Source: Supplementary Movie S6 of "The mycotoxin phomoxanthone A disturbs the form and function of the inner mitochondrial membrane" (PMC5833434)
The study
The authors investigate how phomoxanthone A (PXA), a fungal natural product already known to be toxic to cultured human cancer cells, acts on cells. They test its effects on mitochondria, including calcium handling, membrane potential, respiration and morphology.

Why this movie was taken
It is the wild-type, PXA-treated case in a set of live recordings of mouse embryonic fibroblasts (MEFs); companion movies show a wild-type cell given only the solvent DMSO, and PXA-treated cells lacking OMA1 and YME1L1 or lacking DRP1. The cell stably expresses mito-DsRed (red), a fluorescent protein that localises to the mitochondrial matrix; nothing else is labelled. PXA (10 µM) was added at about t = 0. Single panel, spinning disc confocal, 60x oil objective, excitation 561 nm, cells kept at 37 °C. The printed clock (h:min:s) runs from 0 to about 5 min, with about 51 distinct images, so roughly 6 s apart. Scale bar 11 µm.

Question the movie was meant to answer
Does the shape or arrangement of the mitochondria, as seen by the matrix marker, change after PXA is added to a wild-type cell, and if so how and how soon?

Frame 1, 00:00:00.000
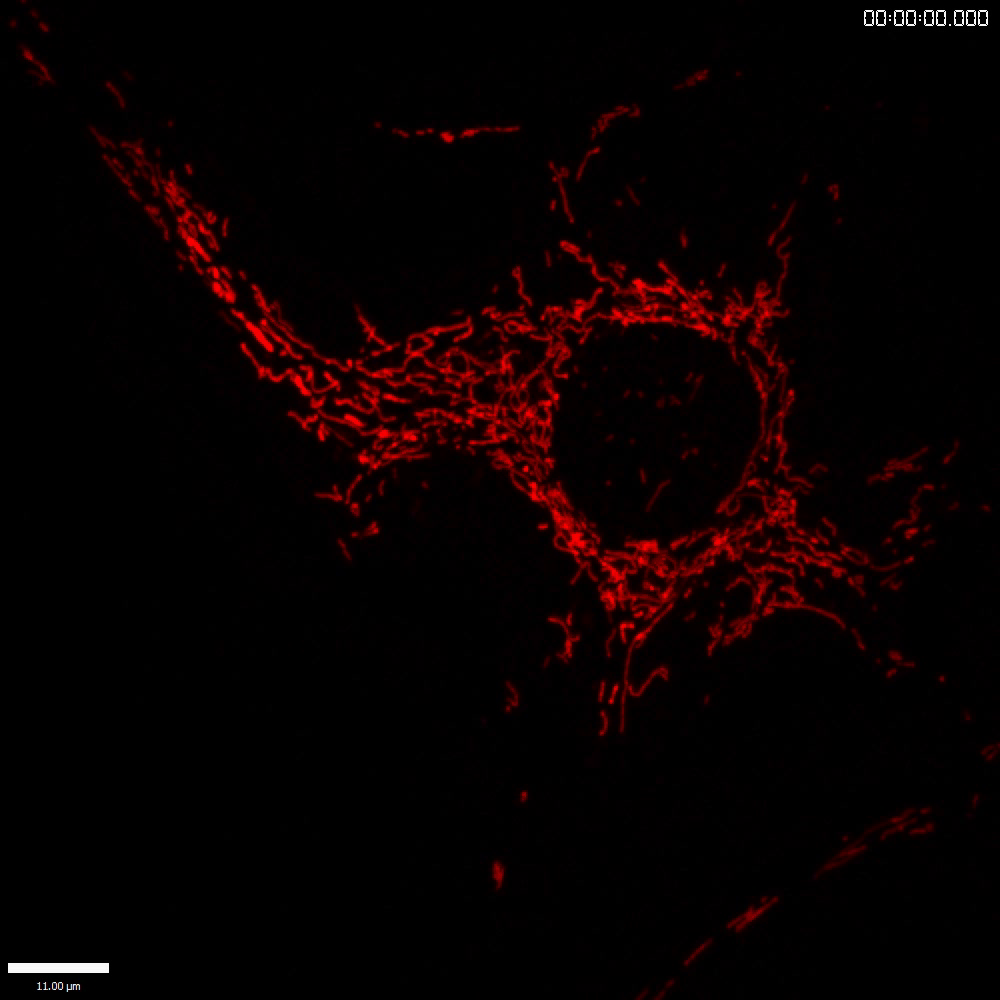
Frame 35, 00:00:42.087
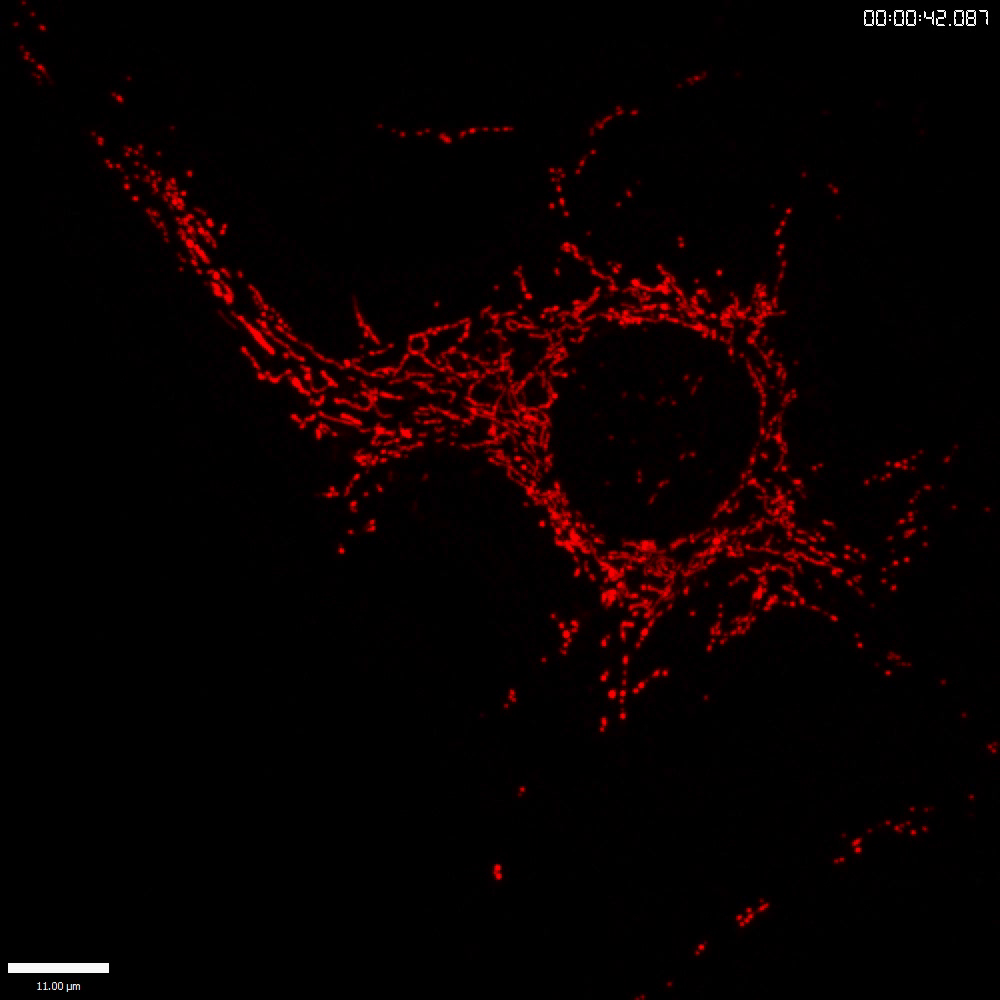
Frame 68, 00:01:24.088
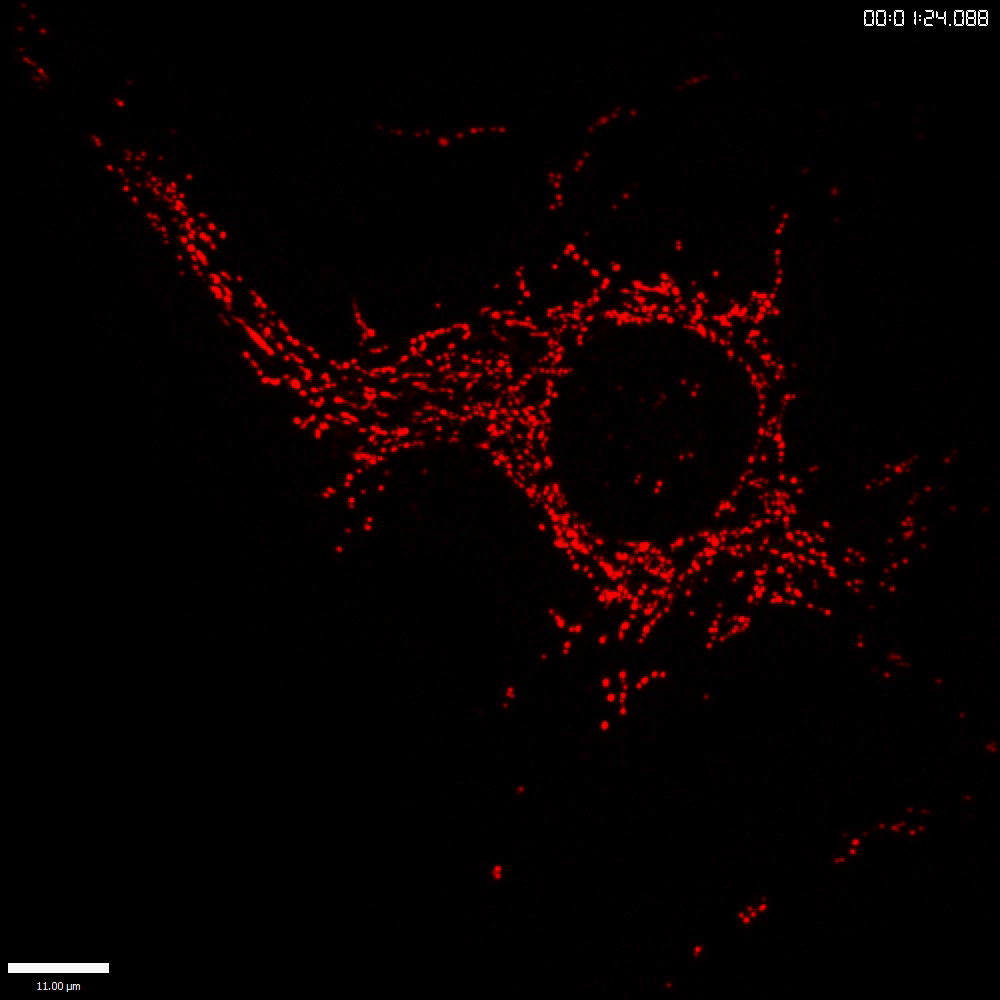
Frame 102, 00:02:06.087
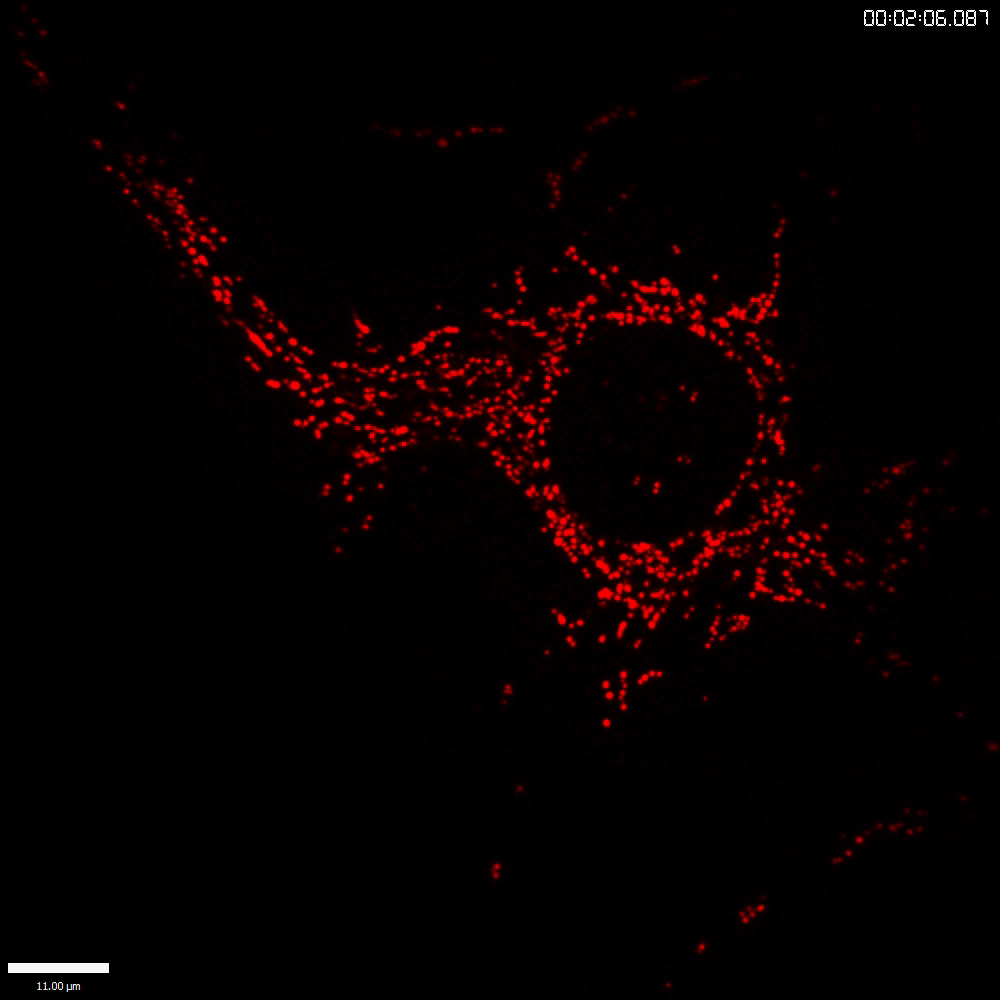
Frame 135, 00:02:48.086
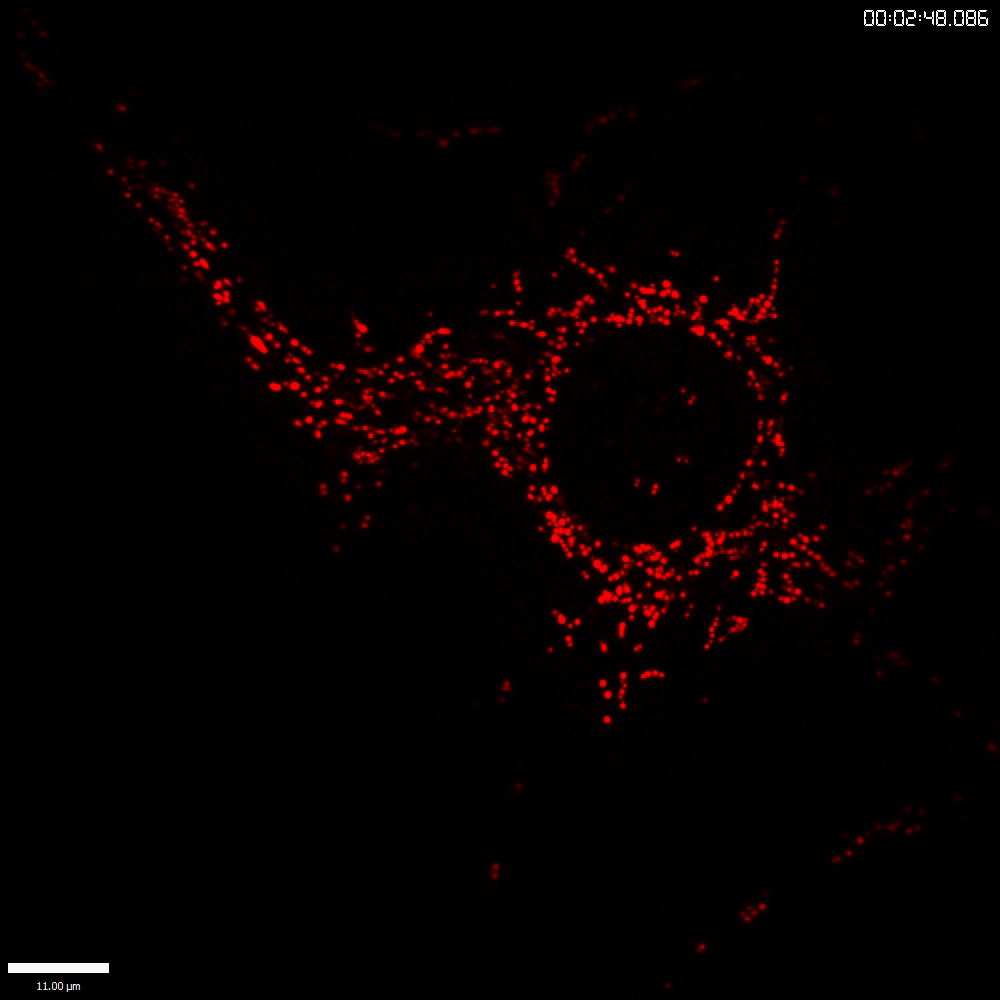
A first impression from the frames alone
Beading starts in thin peripheral filaments and reaches the dense regions 20–30 s later. Seen: isolated filaments bead by 18–30 s, while mitochondria between nucleus and process stay largely tubular at 42 s and bead between 48 and 72 s. The lag is too long for small-molecule diffusion across one cell unless uptake, cell thickness or binding slows it. Inference: PXA may act sooner in thin cytoplasm, crowded mitochondria may share and dilute the dose, or membrane potential and cristae may differ by region.

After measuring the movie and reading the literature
Toxin beads sparse outer mitochondria before crowded ones
After a fungal toxin is added, faint, sparsely placed mitochondria break into beads roughly 25 to 50 seconds before bright, crowded ones in two of the three treated-cell movies examined, but what sets this order was not tested.

What sets the order was not tested: no movie images cell thickness, local drug, membrane potential or calcium. What is seen is an order, in two of three PXA-treated movies.

In the wild-type fibroblast, isolated filaments show gaps by 18-30 s, while well-resolved loops between nucleus and process are mostly smooth at 36-42 s and bead between 48 and 72 s. A roundness score, flat throughout the DMSO movie of what looks like the same cell, gives half-times of 14-20 s in sparse regions, 41 s in the densest and 47 s in the nucleus-process network. Among 67 usable single tubules, medians are 18-30 s in sparse and 69 s in the densest surroundings. Sparse mitochondria piled artificially to high density still gave 18-20 s, against 45 s for the real dense zone, so crowding does not simply hide the beads.

The first reader's wording needs narrowing. An outlying group at lower left is late (45 s), one isolated spike remains unbeaded, the process is early at its tip but late at its stem, and distance from the nucleus does not predict tubule time. 'Sparse and faint first' fits this cell better than 'peripheral first', and 'thin' is not supported by measured width.

In the one OMA1-YME1L1-lacking cell, beading does run from the rim (65 s on the clock) to the ring around the nucleus (117 s), with similar times on four sides. With the early margins in the first cell, this argues against one drug front, though a weak positional trend in the first cell counts the other way. The DRP1-lacking movie resolves no order at 20 s per image, and the paper's HeLa series shows none at 45, 60 and 90 s.

Causes compete. In the second cell, sparse mitochondria over the nucleus (87 s) precede the crowded ring, favouring local load or access over distance. In the first cell, starting brightness predicts time best (20 +/- 5 s per SD) and density adds nothing beside it. Brightness-matched bins disagree: one shows a density lag (21 against 48 s), another is unordered. Dose per mitochondrion and tubule load remain entangled; I hold them jointly at 0.45. The diffusion argument is not decisive.

The passages read say only that fragmentation occurs within minutes. The nearest opened paper reports mostly peripheral pearling in light-damaged, Drp1-depleted fibroblasts. New here is the timing within single cells after PXA, from two cells.

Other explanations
1. Tubule calibre or matrix content alone sets the speed (0.3). For: brightness regression; bright tubules in the process stem stay long. Against: density lag in the 60-120 brightness bin; measured width rho 0.23, p 0.06 (near the resolution limit).
2. Crowding hides early beads (0.05 as full cause). Against: superposition control; resolved loops still smooth at 36-42 s.
3. Direction of PXA delivery (0.07). Against: early margins on several sides and similar S7 sides. For: in S6 single-tubule time falls with x (rho -0.34, p 0.005) and y (rho -0.27, p 0.03); neither survives the regression. Delivery side is not known.
4. Light damage (0.05 as cause of beading). Red-dye fibroblast mitochondria pearl under laser light. Against: same-looking cell, same interval, DMSO, no beading. PXA plus the light already received in S5 is not excluded.
5. Regional potential, cristae or calcium (0.08): untested. The paper's cytosolic calcium rise lags 2-5 min in Ramos cells, later than this beading, but in another cell type.
The first reader's statement that the lag is too long for small-molecule diffusion is not decisive: mixing, uptake and binding were not measured.

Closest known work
Nearest, opened in passages: PMC11853634, pearl-necklace mitochondria in Drp1-knockdown fibroblasts caused by light, 'mostly present in the periphery of cells; however, in more severe cases it was also observed around the nucleus'. Same: outer mitochondria of fibroblasts bead more readily. Different: trigger, fission state, and severity across cells rather than timing in one cell. Left as new: a timed order within single cells after PXA.
PMC5833434 (source, passages opened): same beading, no order within the cell.
PMC13627768 (review, passages opened): pearling within seconds without the fission machinery; its heuristic says larger radius favours instability, which does not predict thin tubes first. No regional timing in the passages read.
PMC8993832 (not opened, abstract only): in neurons deprived of oxygen and glucose, fragmentation 'occurred successively in the axon and soma'; a regional sequence under a different stress.
PMC7356042 (not opened, abstract only): a proposed PXA target; abstract gives no order.

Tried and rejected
A curvature-weighted pixel score had the wrong sign for beads; replaced by peak roundness. The smoothed half-time map gave density rho 0.46, brightness 0.54, nuclear distance -0.31, x -0.38, with noisy points near 100 s; kept only as a guide. The first S7 regional run counted flat background as peaks; discarded, rerun with stricter peaks, a change made after seeing the failed run. S7 times assume 5 s per image; its clock jumps from 15.1 to 21.5 s, so absolute times are good to several seconds. S6 mitochondria over the nucleus were uninformative, 28 s [0-35], so the over-nucleus argument rests on S7 alone. A first per-tubule script failed on syntax.

